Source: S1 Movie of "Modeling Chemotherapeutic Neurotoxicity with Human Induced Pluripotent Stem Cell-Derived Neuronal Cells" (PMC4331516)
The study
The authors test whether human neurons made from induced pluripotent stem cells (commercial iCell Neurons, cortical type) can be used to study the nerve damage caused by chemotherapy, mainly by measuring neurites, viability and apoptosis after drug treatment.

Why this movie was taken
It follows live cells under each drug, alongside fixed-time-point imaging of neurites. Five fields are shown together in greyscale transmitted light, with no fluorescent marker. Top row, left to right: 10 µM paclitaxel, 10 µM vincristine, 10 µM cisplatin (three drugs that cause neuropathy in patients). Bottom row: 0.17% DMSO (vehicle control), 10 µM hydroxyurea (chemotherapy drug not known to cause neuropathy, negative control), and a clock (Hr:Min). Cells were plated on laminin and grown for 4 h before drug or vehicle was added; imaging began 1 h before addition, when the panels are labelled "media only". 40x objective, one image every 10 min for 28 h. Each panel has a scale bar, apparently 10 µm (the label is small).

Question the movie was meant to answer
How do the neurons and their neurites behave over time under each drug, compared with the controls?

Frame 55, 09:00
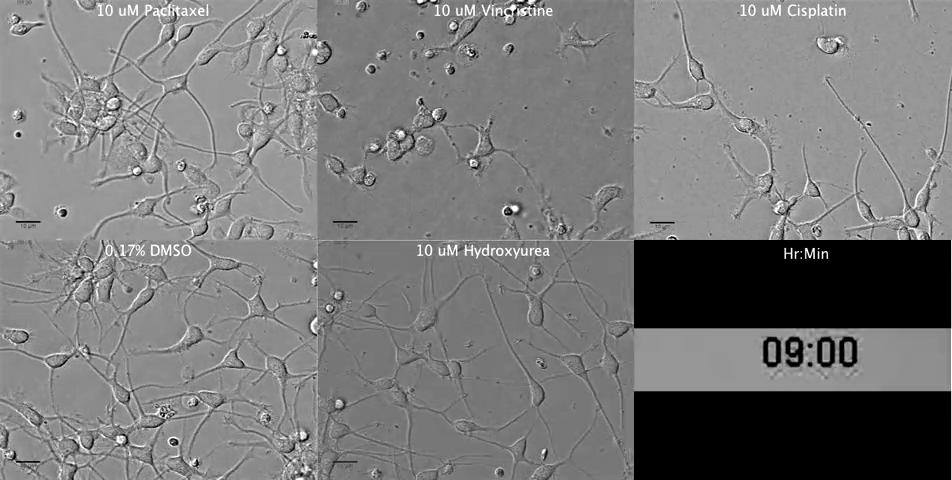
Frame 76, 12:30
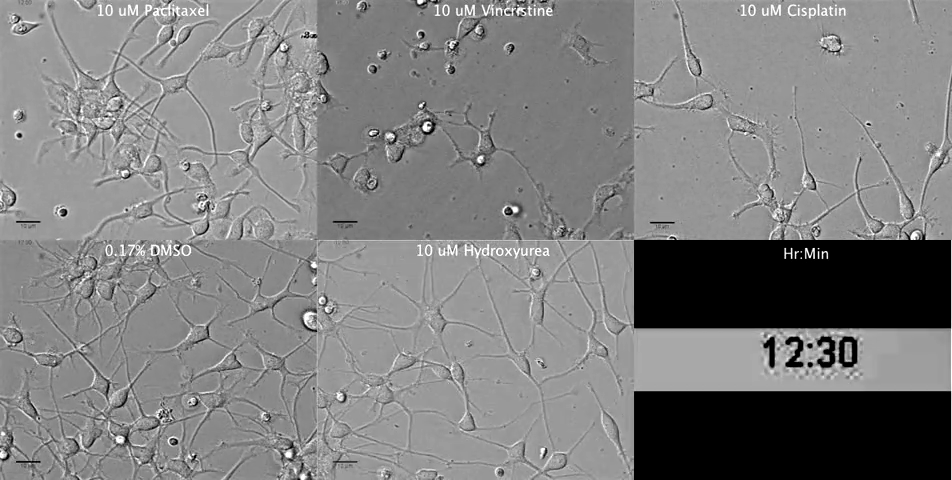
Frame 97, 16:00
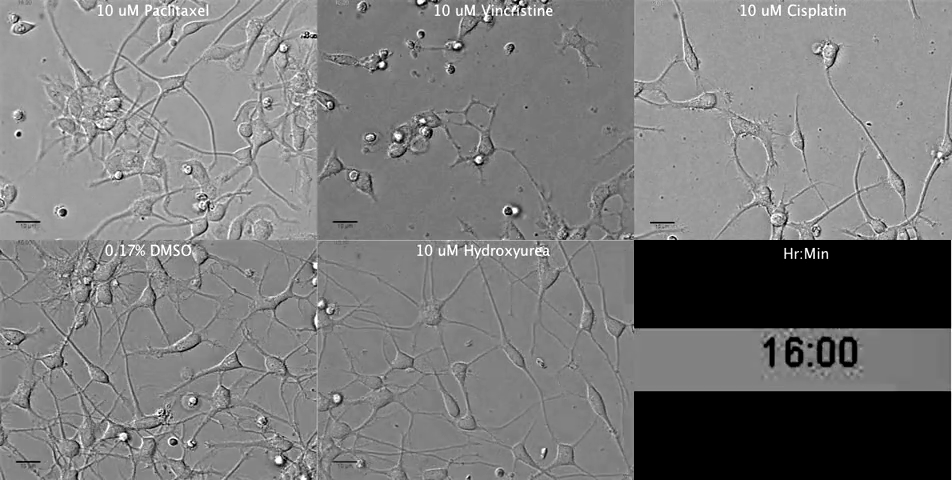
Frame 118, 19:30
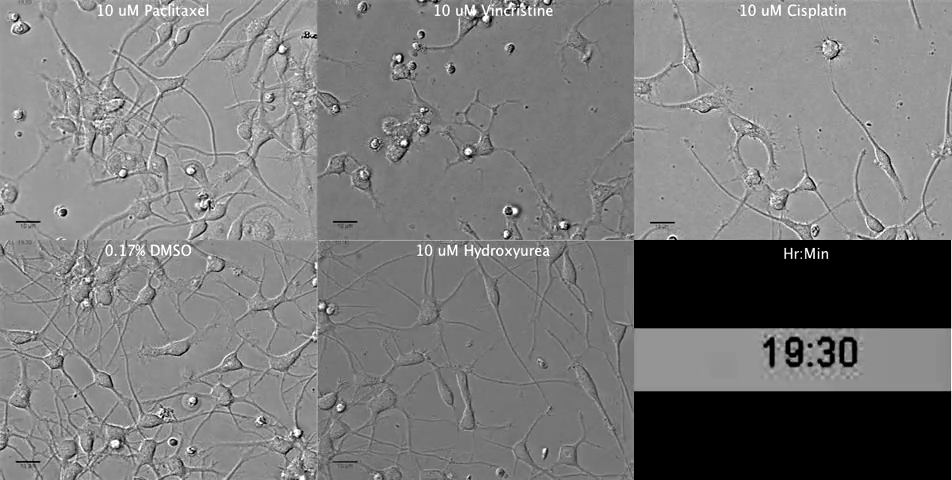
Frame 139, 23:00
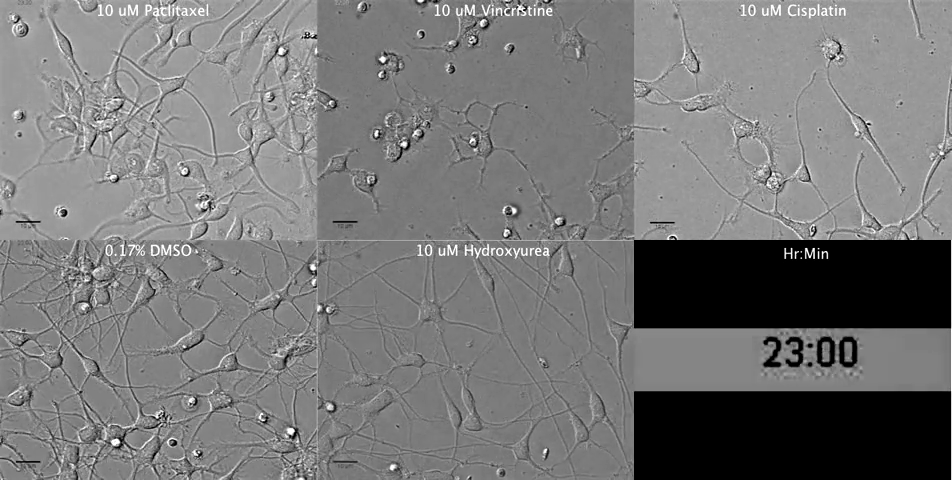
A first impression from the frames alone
Neurons build and rearrange thin, angular processes after vincristine has removed their long shafts. The central cell touches its ragged neighbour with a thread at 06:10-06:40, lets go, and reconnects by 07:10 as a link of roughly 25 µm that lasts. Its short arms close into a loop by 14:30, and thin processes of 15-25 µm appear near the right edge. Touch, release and re-touch favour active protrusion over a tether left behind by retraction. Vincristine at 10 µM is expected to remove most dynamic microtubules, so these processes are probably actin-driven, or they contain a drug-resistant microtubule remnant. Failure to regain long, straight shafts while short links form would separate two parts of outgrowth: actin probing, and microtubule consolidation. The mechanism is inference.

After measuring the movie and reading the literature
Vincristine-treated neurons still build new thin processes
In one filmed field of human neurons kept in a microtubule-destroying drug, long neurites shrank within hours, yet about six cells then put out new thin processes, and in two cell pairs these touched, let go, re-touched and finally stayed attached for hours.

No actin or tubulin was labelled, so what drives these processes is untested; this is one dish at ten-minute intervals.

Vincristine stops tubulin assembling into microtubules, the stiff core of long neurites. The authors used this panel to show neurite retraction, and it is there: the central neuron loses its right-hand shafts by frame 20 and most of its 44 µm left neurite by frame 41. DMSO neurons keep growing.

The first reader saw that building continues, and the pixels agree. A thin arm of the central cell reaches a ragged neighbour at frame 30, earlier than reported, and is off at 31; it touches around 37, is off at 42-43 with a forked tip pointing elsewhere, and a 30 µm line is there at 44-45. It lapses again at 47-48 and 53, then holds: 115 of 116 frames from 54 on. The gap was empty in 13 of 13 frames at 1-19 under the same threshold. A looser threshold could not tell touch from release and I do not rely on it.

A second pair, at the right edge, behaves alike: a new process advances 9 µm in 20 min, touches and lets go four times, then stays for 35 of 35 frames. Two arms of the central cell meet at frame 83 and stay closed in 86 of 86 frames from 84. By eye, about 6 of about 9 spread cells make new processes; the rounded cells mostly do not.

Untreated neurons do this too: arms appear, swing and withdraw in DMSO. So the result is that ordinary exploring survives the loss of the long shafts, not that vincristine provokes it. Actin is the likely motor, since zebrafish neurons without detectable microtubules make F-actin-rich protrusions. But those lasted at most 90 min and averaged under 10 µm; these contacts last about 6, 14 and 19 h. Contact may stabilise them, or microtubules may remain. The reader's split between actin probing and microtubule consolidation is not shown, because a long link does consolidate.

The paper's 72 h data fit: in this line process number stays near control at 10 µM while length falls to a third, though in four other lines number falls to about 0.5-0.8. The movie adds that some of the short processes are newly made, not stumps. I rate it real, and a new case of a known kind. Tubulin and actin staining of the links would decide the cause.

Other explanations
(a) Old retraction fibre in and out of focus: about 6% for the link. The line at frame 30 appears and vanishes within 20 min and a faint fibre there is conceivable; but nothing spans the gap at 1-19, the arm reorients, and a static speck keeps its contrast over frames 34-49. It does not explain the right edge.
(b) The ragged cell's spikes supply part of the link, or a process snaps sideways: about 25% for the 29-30 or 43-44 step; sampling at 10 min cannot decide. Still active remodelling.
(c) Drug-resistant or re-formed microtubules in the new processes, or adaptation to the drug: about 35%; fits the long persistence; untested.
(d) Non-neuronal cells: about 5% for the main link; the central cell was a multipolar neuron before drug. The ragged and upper-right cells are flat and of uncertain type. The >97% neuronal purity in the text refers to the LCL-derived lines, not to these cells.
(e) Drug inactive in this dish: about 3%; shafts retract soon after addition, unlike DMSO.

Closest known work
Nearest: PMC9638849 (opened). Zebrafish spinal neurons in nocodazole, no detectable microtubules: most (45/54) retract existing protrusions, all make short transient ones (mean 4.4 µm, 16 min), 14/54 make an F-actin-rich axon-like one (9.6 µm, 65 min, at most 90 min). Same: loss then new protrusion under a microtubule poison. Left as new: vincristine, human neurons in culture, loss of grown neurites, longer processes, contacts lasting about 6-19 h. PMC3788765 (opened in passages): dendritic filopodia in untreated rat neurons touch each other transiently and are stabilised by ZO-1/nectin/cadherin; same touch-release behaviour, no drug. PMC10655812 (opened in passages): vincristine on human iPSC sensory neurons; no live regrowth in the passages found. PMC10913830, PMC3705140, PMC10711657: not opened, search openings only. Older colchicine work on sensory neurons is recalled, not checked.

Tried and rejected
Drift, repeated frames and focus as the cause. Reuse of the pre-drug neurite track: a different track. Loose null threshold as proof of attachment: rejected, it passes frames with a visible gap. Fixed-box loop test: failed once the loop moved, replaced by an enclosed-area test. Field-wide thin-structure length: falls from 380 to about 140 px and climbs to 266-282 px, but the skeleton misses many neurites, frames 1-4 give only 229, and the paclitaxel and cisplatin panels also climb late, so not used as evidence of drug-specific regrowth. Touch-release as a vincristine effect: rejected, DMSO arms also come and go. Nine searches found no live record of regrowth in vincristine.

